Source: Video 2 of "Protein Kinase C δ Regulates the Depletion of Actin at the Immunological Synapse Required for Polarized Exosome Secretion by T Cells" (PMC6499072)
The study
The authors use Jurkat T-cell clones with normal or shRNA-reduced PKCδ, pair them with Raji B cells carrying the superantigen SEE so that an immune synapse can form, and study the traffic of multivesicular bodies (MVB) and exosome secretion.

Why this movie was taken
It follows GFP-tagged mouse PKCδ (resistant to the shRNA) in live cells. Blue (CMAC) marks Raji cells; green is GFP-PKCδ; cyan is CFP-CD63, an MVB marker. Four panels: upper left, control clone C3 with both tags; upper right, C3, green and blue only, enlarged; lower left, PKCδ-reduced clone P6 with very low GFP-PKCδ; lower right, P6 with high GFP-PKCδ. Except at upper right, each panel has cyan plus blue (left), green plus blue (right) and transmitted light plus blue (below). Fluorescence time-lapse microscopy. Each panel has its own clock, from 0 to 132, 28, 144 and 73 min respectively. Any yellow arrows are the authors' marks. No scale bar is visible.

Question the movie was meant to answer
Where are GFP-PKCδ and the CD63 vesicles over time relative to the Raji contact, and does this differ between clones and GFP-PKCδ levels?

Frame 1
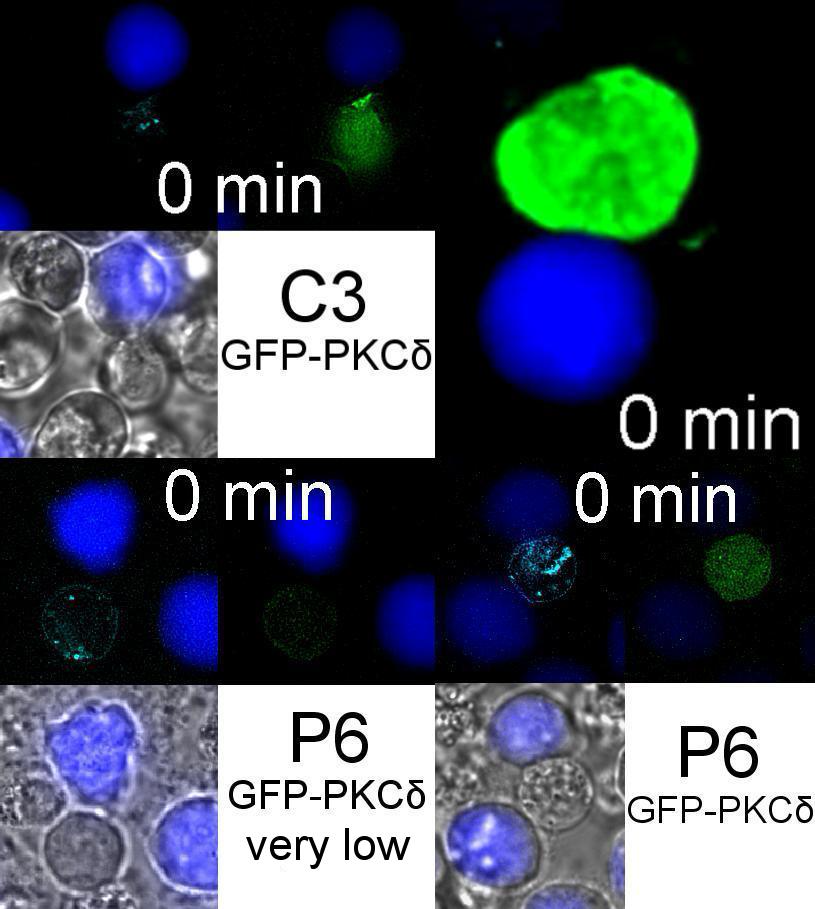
A Jurkat T cell recognises SEE presented by a Raji B cell through its T-cell receptor and builds an immune synapse at the contact. In other work, receptor signalling generates diacylglycerol there, which recruits several novel PKCs and activates PKCδ, while actin is remodelled and the centrosome moves toward the contact. Three of the four novel PKCs (θ, ε and η) are reported to accumulate at the synapse, PKCδ being the exception [PMC3994095], so visible PKCδ enrichment cannot be assumed. MVBs carried with the centrosome can then fuse with the plasma membrane and release their vesicles as exosomes. The experiment asks whether PKCδ gathers at the synapse, and whether MVBs fail to polarise when PKCδ is scarce and recover when GFP-PKCδ is supplied.

The cells start at different stages. The first C3 cell already concentrates GFP-PKCδ at its Raji-facing edge, with CD63 vesicles scattered in the half nearest that contact, so signalling has probably begun before the clock starts. The enlarged C3 cell touches its Raji partner but still holds GFP-PKCδ throughout its cytoplasm, with no clear enrichment at the interface. The very-low P6 cell has barely detectable GFP-PKCδ, and its brightest CD63 vesicles sit at the pole away from the Raji cell above. The higher-expressing P6 cell lies between two Raji cells, with diffuse GFP-PKCδ and a large off-centre CD63 cluster not clearly committed to either contact. Both P6 cells also show CD63 along the cell outline, consistent with a plasma-membrane pool.

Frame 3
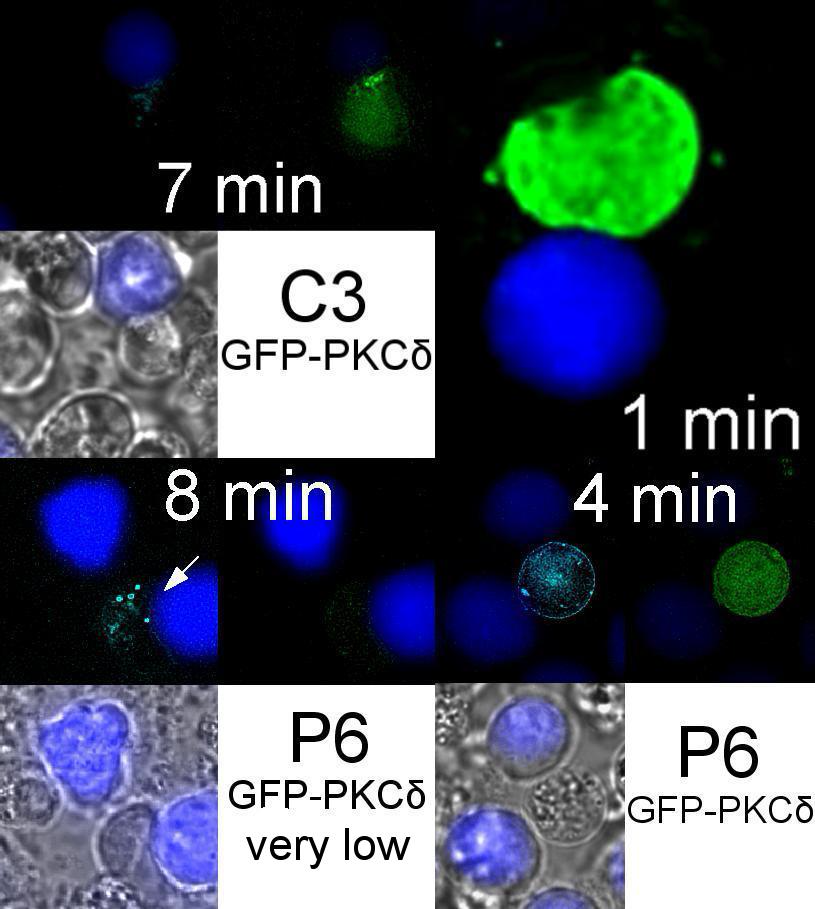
The very-low P6 T cell has found a new partner: it stays put until about 4 min, then by 8 min has moved against the neighbouring Raji cell, where the authors' arrow marks the fresh contact. PKCδ scarcity therefore does not prevent this cell from migrating and attaching. Its CD63 vesicles ring the periphery at 4 min and by 8 min lie mostly in the half that faces the first Raji cell, one close to the new contact, but cell rotation could explain that as well as directed transport.

In the first C3 cell, GFP-PKCδ persists as a patchy band at the interface, consistent with sustained diacylglycerol signalling, and CD63 vesicles remain beneath it. The enlarged C3 cell indents its far side and extends small blebs, probably through cortical actomyosin activity, without clear PKCδ enrichment at the contact. In the higher-expressing P6 cell, the CD63 cluster gives way to fine central signal and a spot near the lower Raji cell; rotation or a focus shift could contribute. Its PKCδ stays diffuse.

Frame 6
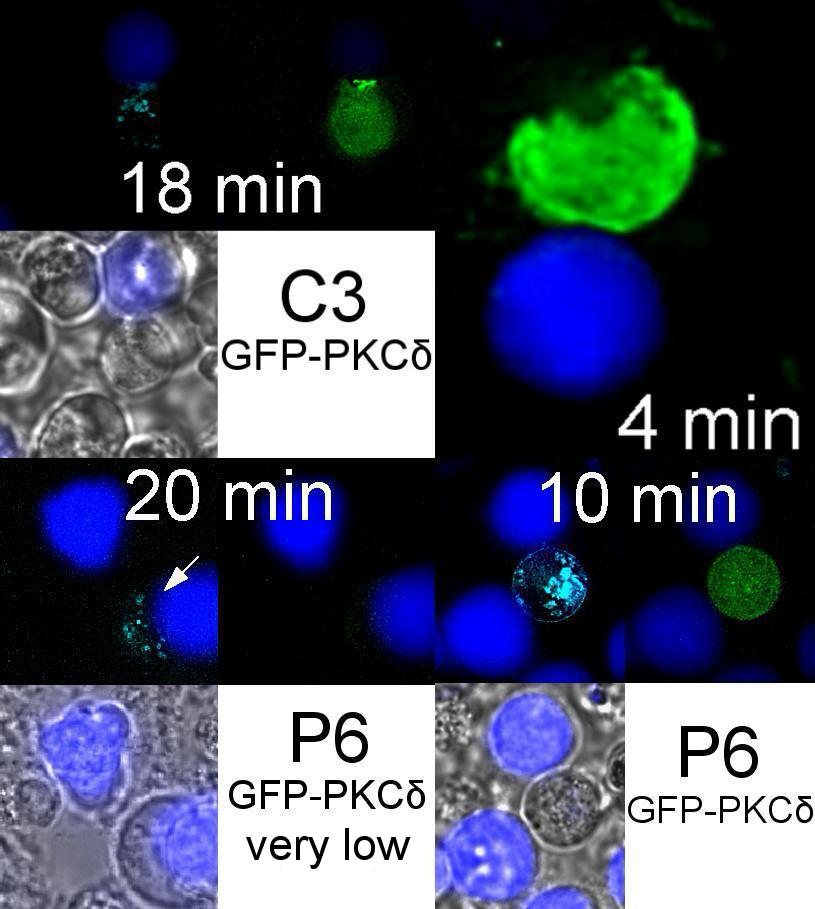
The first C3 cell is keeping its synapse active: GFP-PKCδ holds as a narrow strip at the Raji interface from 11 to 18 min, peaking at more than three times the mean of the cell body, consistent with diacylglycerol production continuing there. CD63 vesicles gather mostly just beneath it, though some lag deeper in the cell, so MVB polarisation looks advanced but incomplete.

The very-low P6 cell flattens into a crescent around its new partner, so adhesion and spreading proceed with little PKCδ. Its CD63 vesicles line up near the contact at 12 min but are loosely scattered again at 20 min, showing proximity without stable convergence.

The enlarged C3 cell progressively loses GFP-PKCδ from its far side as the indentation deepens, probably through cortical contraction or a shape change out of plane; a distinct synaptic band is still missing.

The higher-expressing P6 cell remains uncommitted, with diffuse GFP-PKCδ. Its CD63 cluster vanishes and returns between successive time points while the cell outline widens and narrows, which favours a shifting focal plane over real dispersal of vesicles.

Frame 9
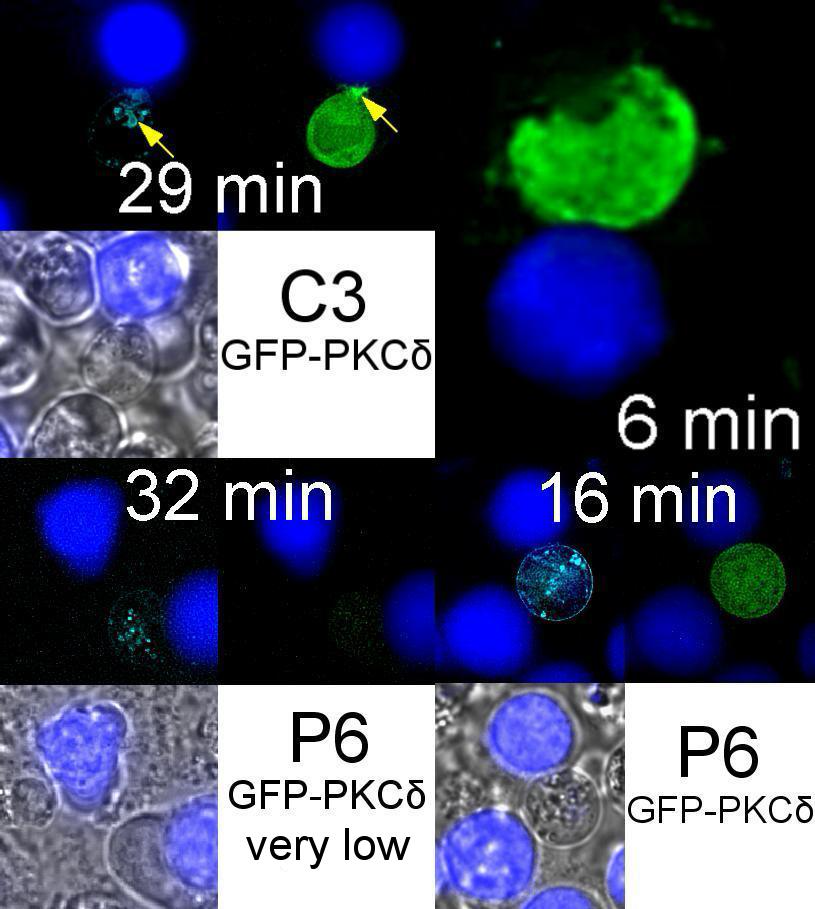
The first C3 cell holds its synapse while its organelles polarise toward it. At 29 min GFP-PKCδ still marks the Raji contact, now as a small bright patch on a narrow neck of cytoplasm, so recruitment has lasted through the interval and diacylglycerol is probably still being made there. The change in focus at 25 to 29 min reveals a dimmer region, probably the nucleus, in the far part of the cell. Most CD63 vesicles cluster between it and the contact, as expected if MVBs follow a centrosome moving to the synapse, though the centrosome is unlabelled. A few spots remain at the far edge, and no vesicle fusion is resolved.

The very-low P6 cell stays attached, but its CD63 vesicles lie scattered through the cell body at 32 min, again without lasting convergence. The higher-expressing P6 cell's CD63 pattern keeps reshuffling without a consistent direction, and its PKCδ remains diffuse. The enlarged C3 cell changes little and still lacks a synaptic band.

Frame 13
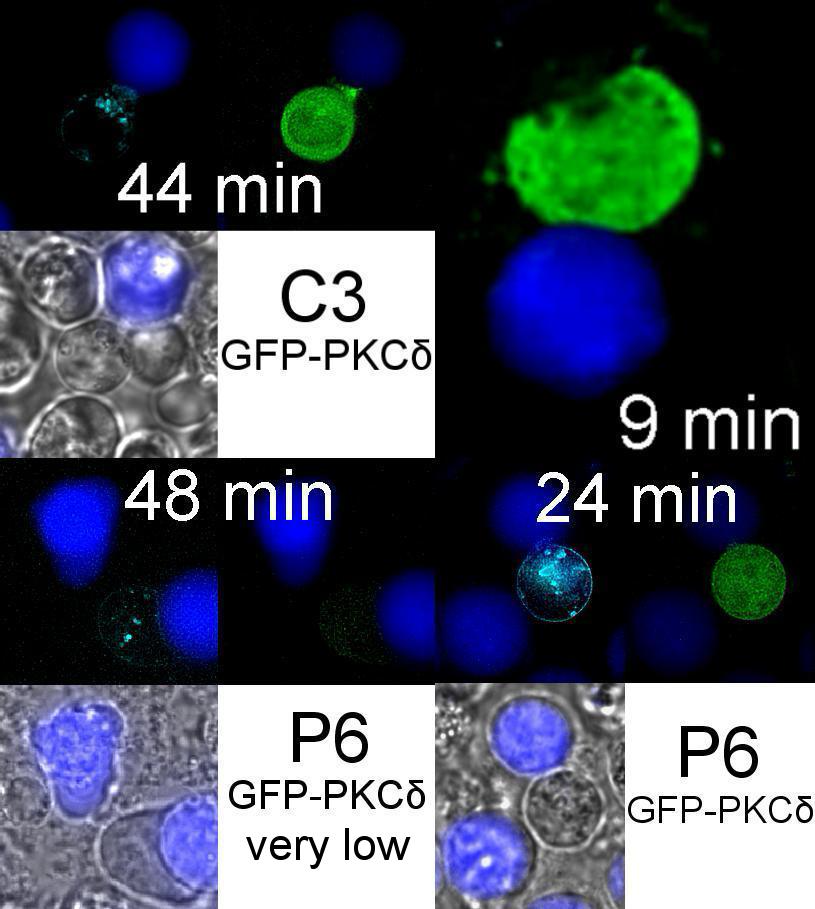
The higher-expressing P6 cell gathers its CD63 vesicles into one large cluster. At 18 min they lie in two groups, one in the half nearer the upper Raji cell and one facing the lower; by 20 to 22 min most form a single cluster on the side away from the lower Raji cell, and at 24 min the signal still favours the upper one. Dynein-driven gathering around a moving centrosome would explain this, though rotation or focus could mimic it. A rounded bulge sits beside the upper contact at 22 min. GFP-PKCδ is still mostly diffuse, but one or two small bright spots appear within the CD63 cluster at 20 to 22 min, a first sign that some PKCδ may sit on vesicles; there is no synaptic band.

The first C3 cell is displaced from its partner but stays tethered. An unlabelled cell now occupies the face of the Raji cell where its body had been, and the body lies about half a cell width to one side. GFP-PKCδ persists at the tip of a narrow neck, and CD63 vesicles remain gathered near its base, so their polarity survives the reshaping.

The very-low P6 cell keeps its contact, but its few in-focus vesicles stay mid-cell. The enlarged C3 cell partly refills its indentation, so that contraction was reversible or partly out of plane; it still shows no synaptic band.

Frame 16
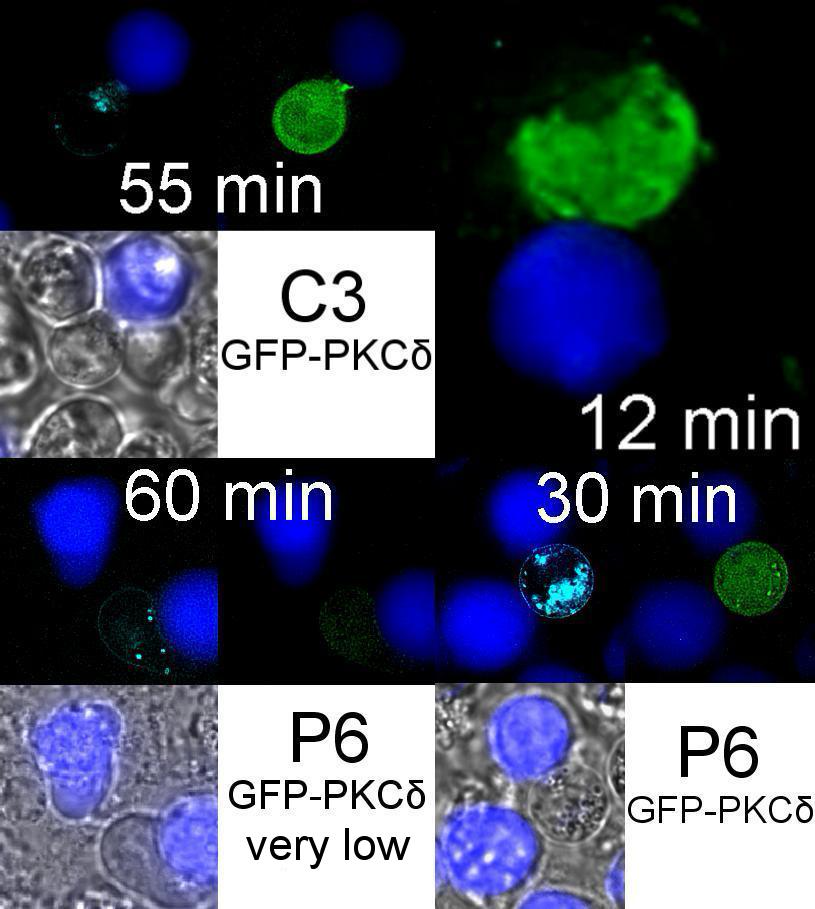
The higher-expressing P6 cell starts to turn, carrying its CD63 vesicles away from the upper Raji cell rather than polarising them toward it. The main cluster still favours that side at 26 min but has swung by roughly a quarter turn by 30 min, to the opposite half, and the small GFP-PKCδ spots beside it move in the same sense. A smaller CD63 group now lies near the upper contact. Dark granules appear in transmitted light in the same region as the main cluster, suggesting large endosomal vesicles; focus also changes, so part of the shift could be vesicles newly in plane. The GFP-positive spots match CD63 sites, either PKCδ on vesicles or CFP bleed-through, but GFP-PKCδ is not enriched at a synapse.

The first C3 cell keeps GFP-PKCδ at its narrow neck, and its CD63 vesicles tighten into one cluster beside the contact, consistent with sustained MVB polarity.

In the very-low P6 cell, a few CD63 vesicles lie along the Raji-facing side at 56 to 60 min, but spaced apart rather than converging. The enlarged C3 cell's far-side indentation deepens again, still without a synaptic band.

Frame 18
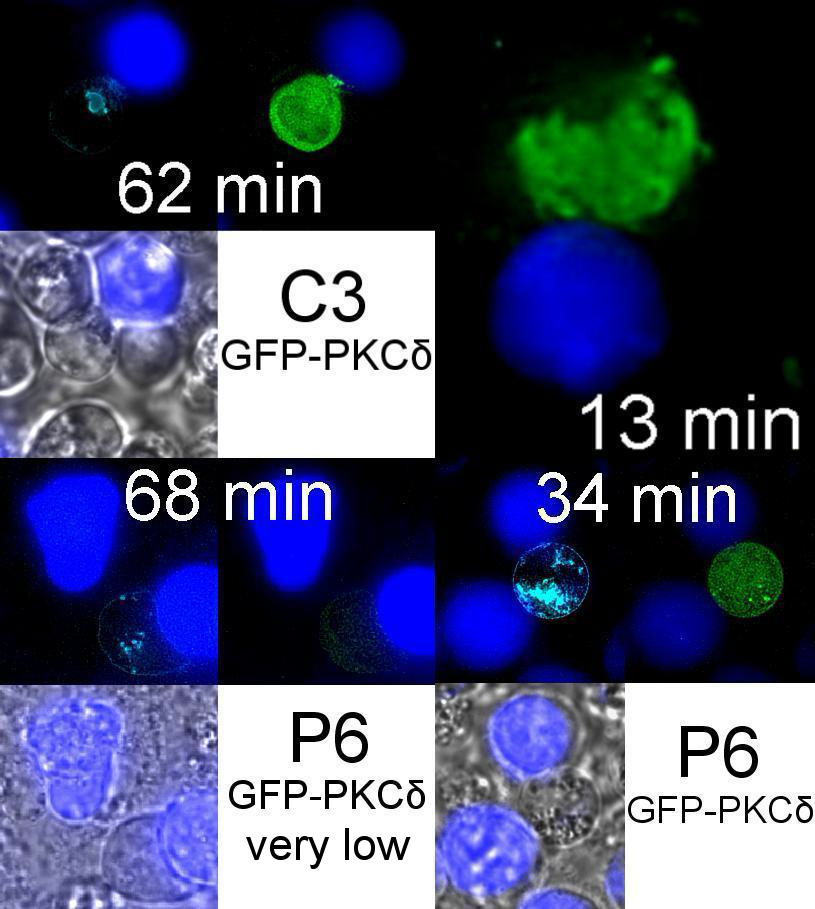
The higher-expressing P6 cell is bringing its CD63 vesicles round toward the lower Raji cell, but perhaps by turning its whole body. From 30 to 34 min the large CD63 mass moves from the far side to the half nearer that partner, while the smaller group by the upper Raji cell and the GFP-positive spots shift in the same rotational sense. This favours cell rotation over motor-driven MVB polarisation, and GFP-PKCδ still marks no synapse.

The very-low P6 cell loses its row of contact-side vesicles: by 64 min they are dispersed, one at the far membrane, and by 68 min several small ones group loosely mid-cell. Its contact persists, so adhesion and MVB docking remain uncoupled, although focus also shifts.

The first C3 cell retains GFP-PKCδ at its contact, as a smaller patch, and its CD63 signal is now a compact, ring-like body behind it, possibly clustered or enlarged MVBs. The enlarged C3 cell changes little beyond a brighter far-side bleb.

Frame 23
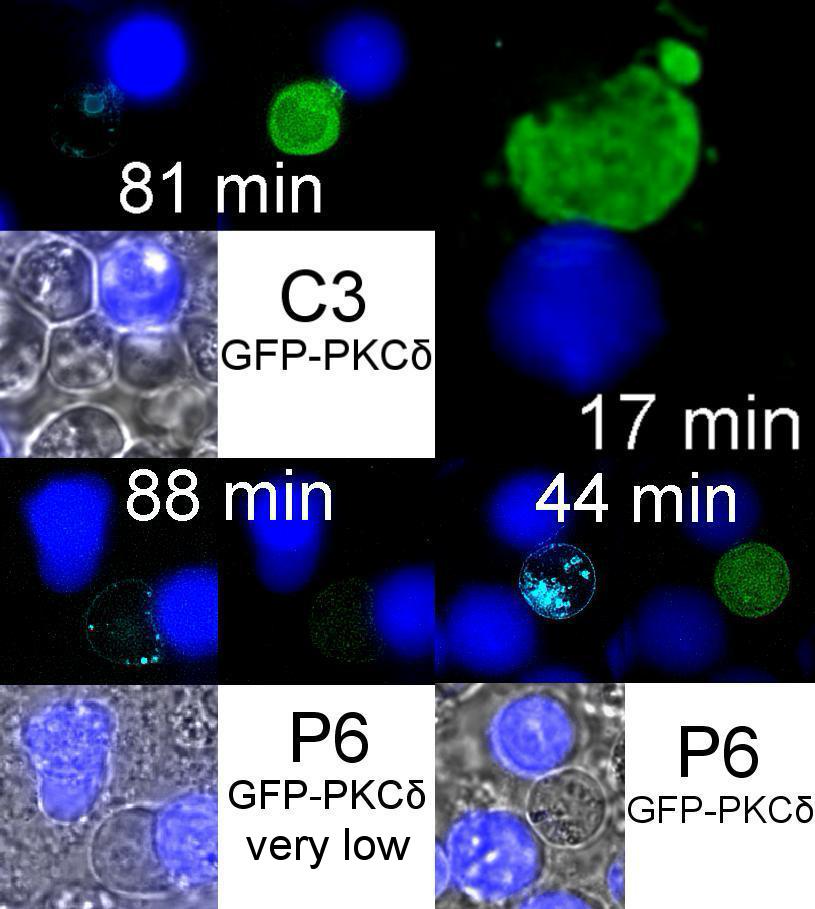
The higher-expressing P6 cell has stopped turning and now holds most of its CD63 vesicles toward the lower Raji cell: from 34 to 44 min the main mass stays in that half, and dark granules gather there in transmitted light. Such persistence makes MVB polarisation more plausible than before, though the earlier turn of the cell set it up. A separate group remains on the opposite side. GFP-PKCδ is mostly diffuse, but small spots persist within the main CD63 mass, clearest at 42 min.

The very-low P6 cell keeps its few CD63 vesicles mid-cell at 76 to 84 min. By 88 min spots line its edge, several at the Raji contact and its lower margin, one at the far membrane; a focus change coincides, so late delivery is uncertain, and they do not converge.

The first C3 cell maintains a smaller PKCδ patch. The CD63 body near it appears as a ring at 70 and 81 min, about a fifth of a cell width across, and as clumped spots in between, so a large CD63-lined compartment probably moves in and out of focus among smaller vesicles. A few vesicles remain at the far edge.

The enlarged C3 cell inflates a far-side bleb into a GFP-PKCδ-filled sphere, probably as pressure drives cytoplasm through weakened cortex. Its indentation largely disappears by 17 min, partly perhaps through refocusing.

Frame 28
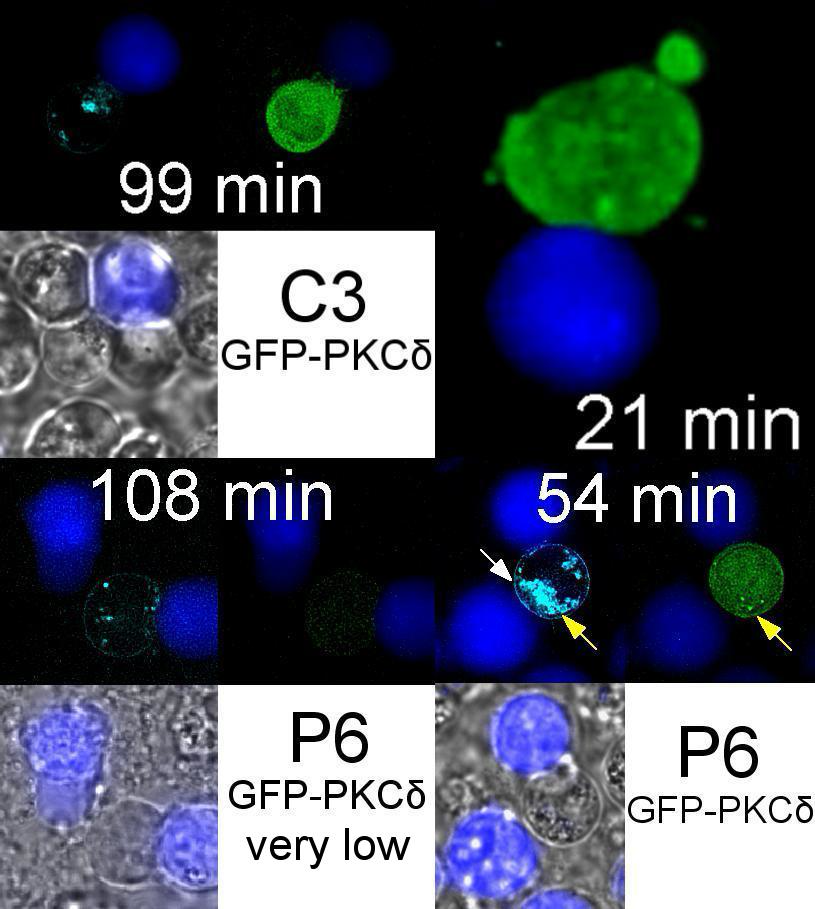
The higher-expressing P6 cell is consolidating MVB polarity toward the lower Raji cell. Its main CD63 mass stays in that half from 44 to 54 min and ends close to the membrane, near the contact marked by the authors. Ten minutes of persistence argues against a passing rotation and fits MVBs held near a docked centrosome, although one CD63 group remains opposite. Small GFP-PKCδ spots recur there, clearest at 50 min, and arrows pair one with CD63 at 54 min. Most of the densest CD63 signal carries no matching GFP, and similar spots occur in cells shown expressing GFP-PKCδ in another movie of this study, so PKCδ on or beside MVBs is more likely than bleed-through. No synaptic band appears.

In the first C3 cell, CD63 stays behind the contact as a looser cluster, but GFP-PKCδ at the neck fades to the level of the cytoplasm by 99 min, suggesting that recruitment is ending, though a neck this thin would also look dim.

The very-low P6 cell brings several CD63 vesicles beside the Raji contact at 100 to 104 min, yet others lie mid-cell and the group thins by 108 min, so polarity is still not held.

The enlarged C3 cell rounds out while its bleb persists. A single GFP-PKCδ spot now stands out just inside the Raji contact, from about 18 min and clear by 19 to 21 min, though there is no synaptic band.

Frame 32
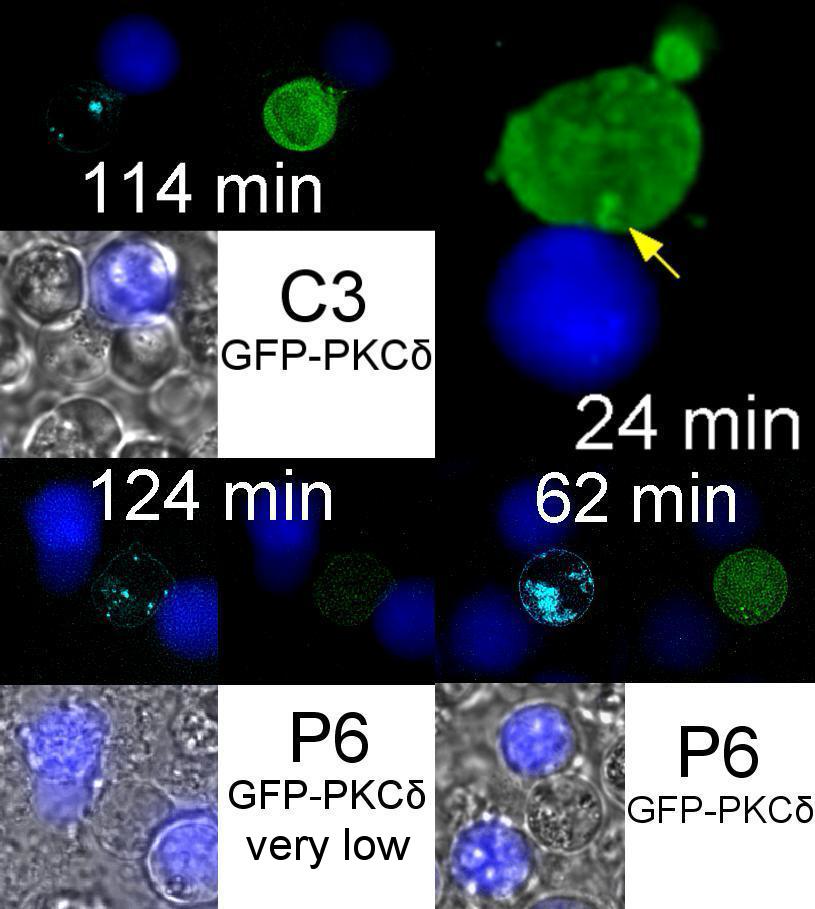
The enlarged C3 cell opens its GFP-PKCδ spot just inside the Raji contact into a ring. It is a partial ring at 22 min, a clear ring at 23 min (arrowed) and an irregular patch at 24 min. Because the rim is bright and the centre dim, PKCδ probably coats the membrane of a vesicle, perhaps one rich in diacylglycerol; enlargement or a slight focus change could reveal the lumen. With no CD63 shown here, an MVB cannot be told from an endocytic vesicle or a membrane fold. The far-side bleb persists.

The first C3 cell draws its loose CD63 cluster back into a compact body on the contact side, so polarity survives nearly two hours. Its neck has thinned to fine projections in which GFP-PKCδ is no brighter than in the cytoplasm.

The higher-expressing P6 cell still holds its main CD63 mass toward the lower Raji cell to 62 min. Its GFP-PKCδ spots recur within that region, supporting a vesicle association.

The very-low P6 cell keeps its contact as its partner shifts, but its CD63 vesicles scatter between mid-cell and the contact side without converging.

